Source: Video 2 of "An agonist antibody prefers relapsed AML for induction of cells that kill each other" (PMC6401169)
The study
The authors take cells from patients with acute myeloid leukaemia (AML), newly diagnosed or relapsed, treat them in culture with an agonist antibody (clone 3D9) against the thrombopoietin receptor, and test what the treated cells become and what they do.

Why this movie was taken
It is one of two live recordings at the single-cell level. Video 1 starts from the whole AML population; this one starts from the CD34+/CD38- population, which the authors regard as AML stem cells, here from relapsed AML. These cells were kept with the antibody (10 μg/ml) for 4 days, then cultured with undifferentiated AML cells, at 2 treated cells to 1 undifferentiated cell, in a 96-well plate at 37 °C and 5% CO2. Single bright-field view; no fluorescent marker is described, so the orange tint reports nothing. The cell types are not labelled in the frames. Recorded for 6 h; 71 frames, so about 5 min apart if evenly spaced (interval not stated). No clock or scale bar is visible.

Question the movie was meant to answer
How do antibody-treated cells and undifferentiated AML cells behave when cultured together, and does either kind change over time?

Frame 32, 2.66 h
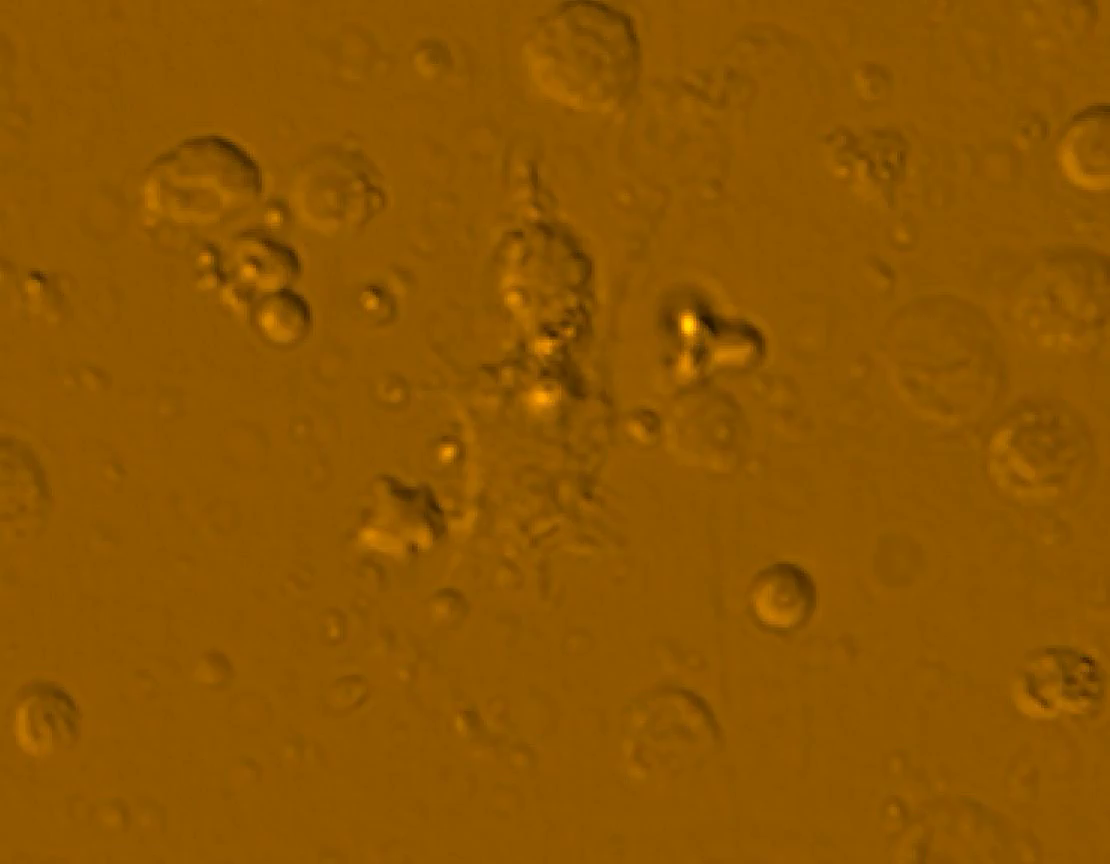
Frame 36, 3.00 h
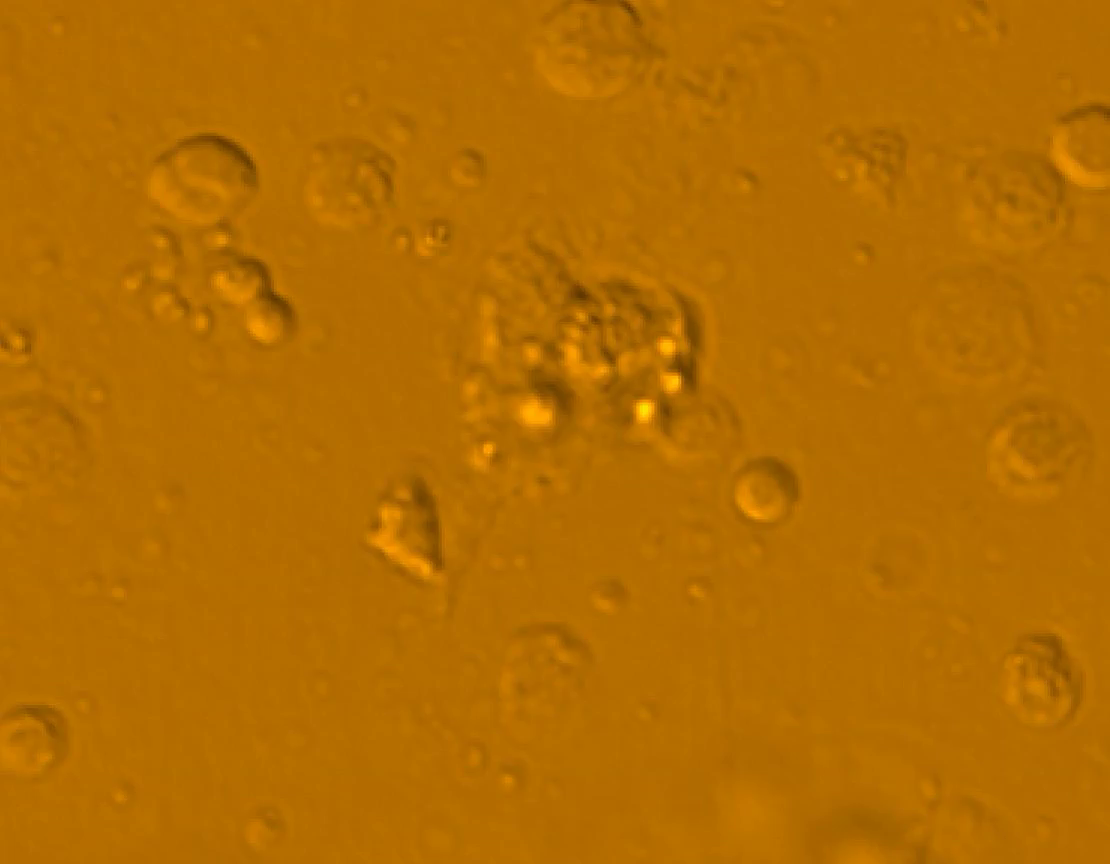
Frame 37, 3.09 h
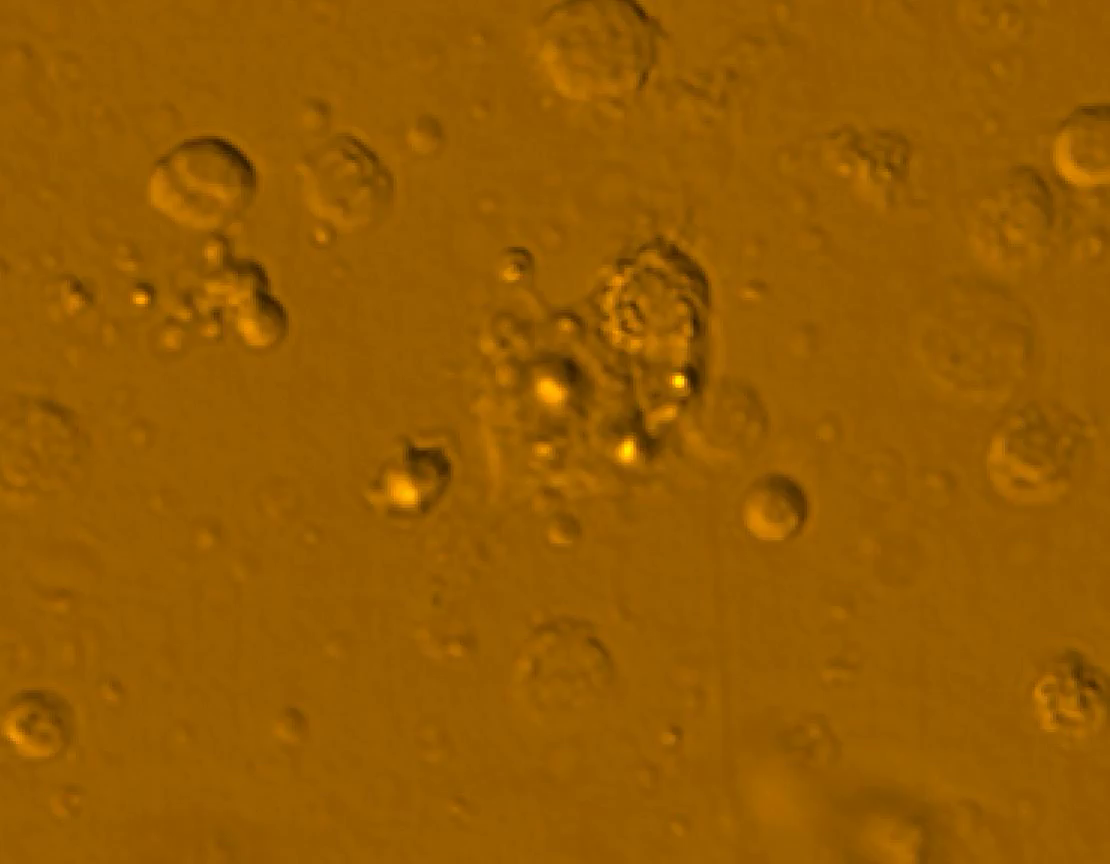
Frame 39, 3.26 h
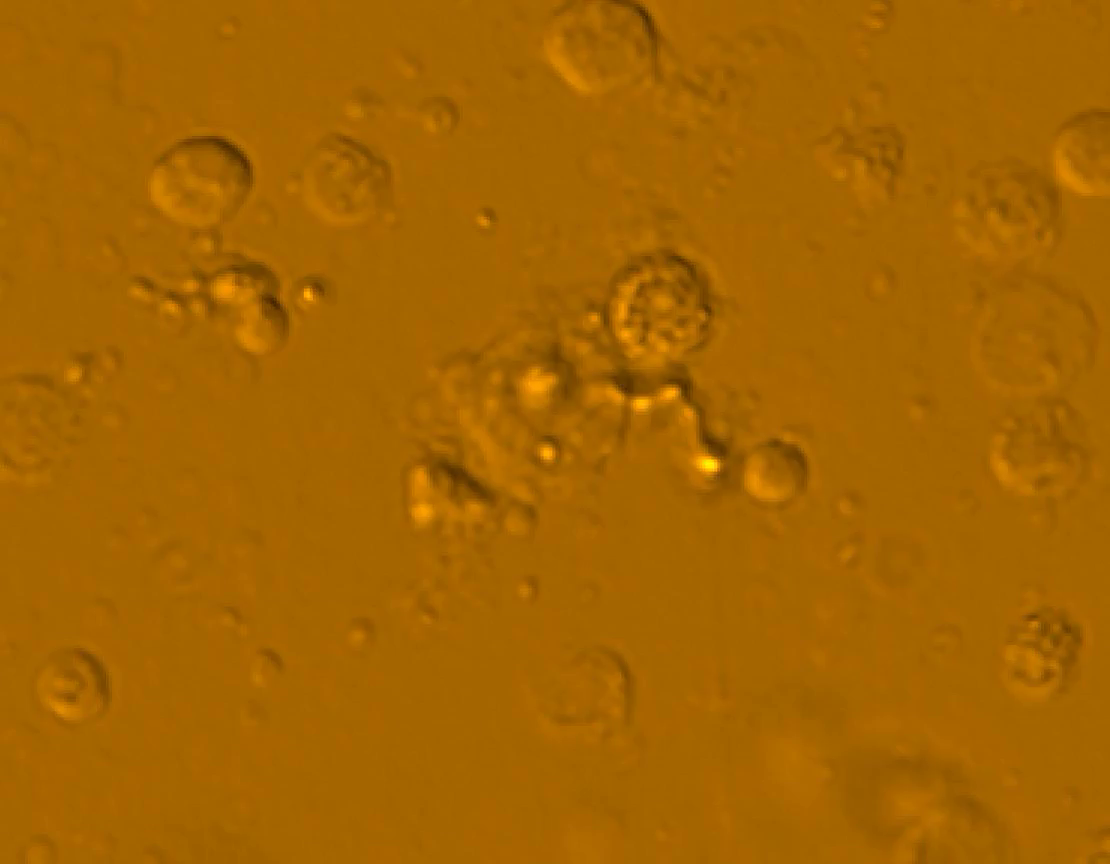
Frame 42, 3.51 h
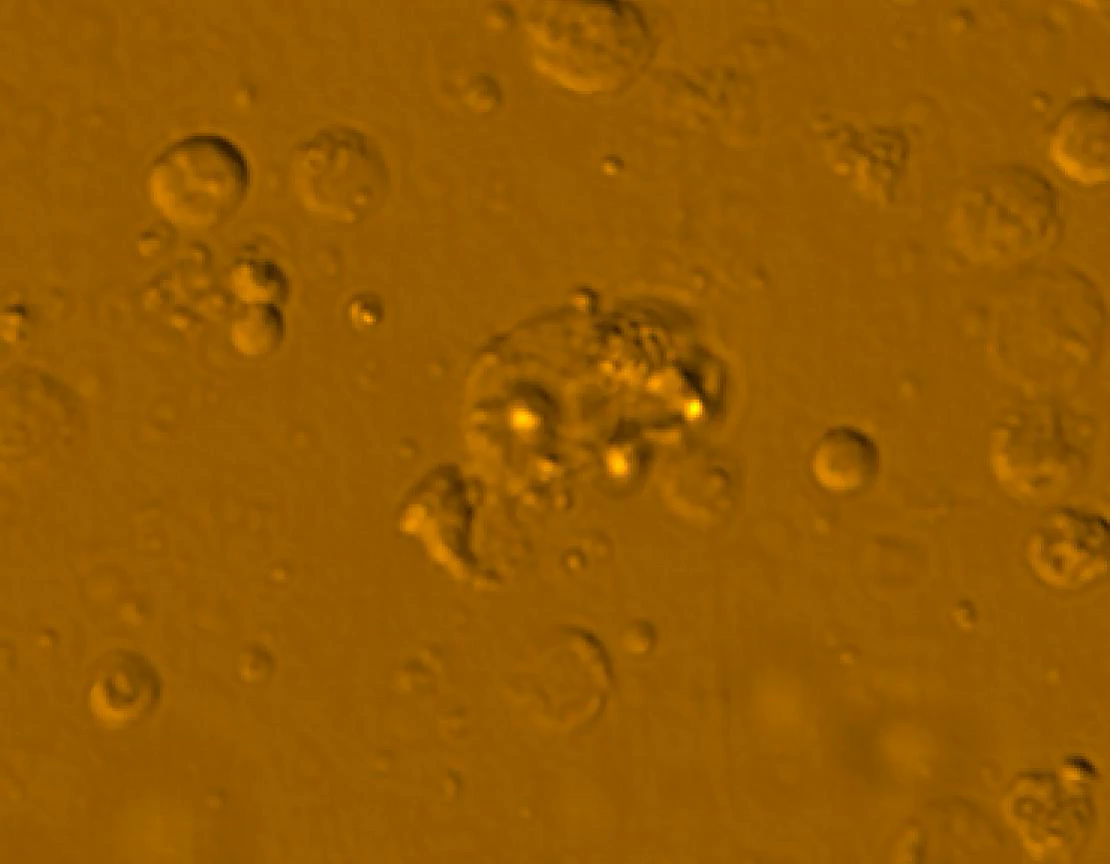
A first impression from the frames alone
Dying-cell material switches repeatedly between spheres, rods and a long kinked beaded strand. Seen: three spheres become a Y-shaped body (2.40-2.66 h), then elongated segments (2.74 h), beads (3.00-3.09 h), a kinked strand longer than a cell (3.26-3.43 h), separate bodies (3.51 h), an arc (3.77-3.94 h), and rounded bodies again (4.11 h). Known: apoptotic bodies usually stay rounded once separated, although dying monocytes can make beaded protrusions (apoptopodia). Inference: either both active cells pull a still-connected, fluid body like a rope, or it was a very deformable living cell. Separate spheres that later form one strand suggest thin membrane links that bright field misses.

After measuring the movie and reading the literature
Soft debris between leukaemia cells repeatedly changes shape
One shiny blob lying between two moving leukaemia cells is seen as spheres, rods, a Y, a kinked strand and rounded lumps again within about two hours, but why it changes shape, where it came from and whether it is dead were not tested.

Limits first. This is one body in one movie, with no marker of death or membrane and frames about five minutes apart. Its origin, whether it is alive, whether it is continuous and what forces act on it were not tested, and cannot be from this file.

What is seen: between a granular round cell and a flat spread cell, shiny material passes from two spheres (frames 26-27) to a rod with a lobe (29-31), a Y (32), a chain (33-34), a bent beaded strand (37-39), an arc (43-47) and two or three rounded bodies (48-52). In frame 39 the strand is about 154 px long, roughly 1.6 widths of the granular cell, with no gap resolved along it. So the reported switching is real.

The account needs correcting. Only two of the three spheres take part. The material was already elongated at frames 20-22. It may not come from the dying neighbour: a shiny body there was rod-like, V-shaped and then round in frames 1-6, before that neighbour blebbed at about frame 9.

My preferred explanation, inferred and at 0.45, is soft corpse material deformed by its neighbours. At 33-47 it touches or abuts the granular cell in about 15 of 15 frames by eye and follows its margin. Three other blebbing cells, two here and one in Video 1, gave large bodies that rounded up and then merged or pressed together; none of the three formed a strand.

The evidence against is substantial. The body is also non-round in 4 of 4 frames away from the granular cell (29-32), and rounded in 3 of 3 frames beside the cells (50-52), so contact does not predict shape. The gap at 29-32 is itself firm only in frame 32, because it depends on threshold and a thin edge of the spread cell runs through it. An angular refractile body elsewhere changes outline away from the granular cell. A small living contractile cell is therefore a serious rival (0.3). Pulling by both cells was not seen.

The source paper does not discuss the material; Figure 2c shows it in passing, with the arrow on the granular cell as the target. The nearest paper opened is PMC4490561, in which dying monocytes make beaded strings unaided; deformation of soft targets by macrophages is in PMC12869388. What is left as new is the return from strand to spheres, in one unidentified body. A membrane dye, annexin V and z-stacks at under 30 s would decide.

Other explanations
1. Small living, contractile cell or fragment (0.3). For: a similar body was already changing shape at frames 1-6; non-round at 29-32 away from the granular cell; the angular body at lower left shows that other refractile objects here change outline. Against: smooth, beaded, no ruffles, ends as debris-like round bodies.
2. Self-driven beaded protrusion of a dying monocyte-lineage cell (apoptopodia; 0.12). For: beads, myeloid lineage, blebbing nearby. Against: described ones are several thin strings growing rapidly from a cell body; here a whole small body lengthens and re-rounds.
3. Process of the granular or spread cell (0.08). For: touches the granular cell at 33-47; a thin edge of the spread cell lies close at 29-32. Against: clear gap at every threshold in frame 32; same strong refractility as the earlier spheres.
4. Overlap, focus or mistaken identity across 5 min frames (0.05). Against: bent limb in open background at 38-39 and gradual course. Not excluded for single steps.

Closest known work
Nearest: PMC4490561 (passages opened): apoptotic THP-1 cells and primary monocytes form beads-on-a-string protrusions up to eight cell lengths that shear into apoptotic bodies. Same: beaded strand, myeloid cells, DIC time-lapse. Differs: self-driven outgrowth from a cell body; no handling by neighbours and no return to spheres in the passages read.
PMC12869388 (passages opened; preprint): macrophages and a model bite, push or engulf soft vesicles or lymphoma cells according to stiffness. Same: soft target and active leukocyte. Differs: opsonised targets; no sphere-rod-strand cycling in the passages read.
PMC7262594 (word search, no relevant passage) and PMC13522565 (passages): general efferocytosis only. PMC12528690, PMC7614509, PMC9674339: abstracts only.
Left as new: only the sphere-Y-strand-sphere sequence in one unidentified body.

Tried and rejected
Segmentation of the body: merged with cells, threshold-dependent. The upper-left pair gave aspect 2.0, 1.8, 2.0 at f46, 52, 70, but 2.75, 1.86, 1.78 at f36, 40, 50 where it merged with neighbours, so not used as evidence of constant shape. My earlier claim that this pair stays round to the end is withdrawn: the two large bodies press into one wedge-shaped mass from about frame 52; only the small fragments stay round. Bead counting by peaks: contaminated by the cells. Control pair spacing: often one or no peak. Frame 41 length: includes the left sphere. My earlier claim of a clear gap at 30-32 is narrowed to frame 32. Two searches for stretched corpses or apoptotic-body mechanics found no closer case.

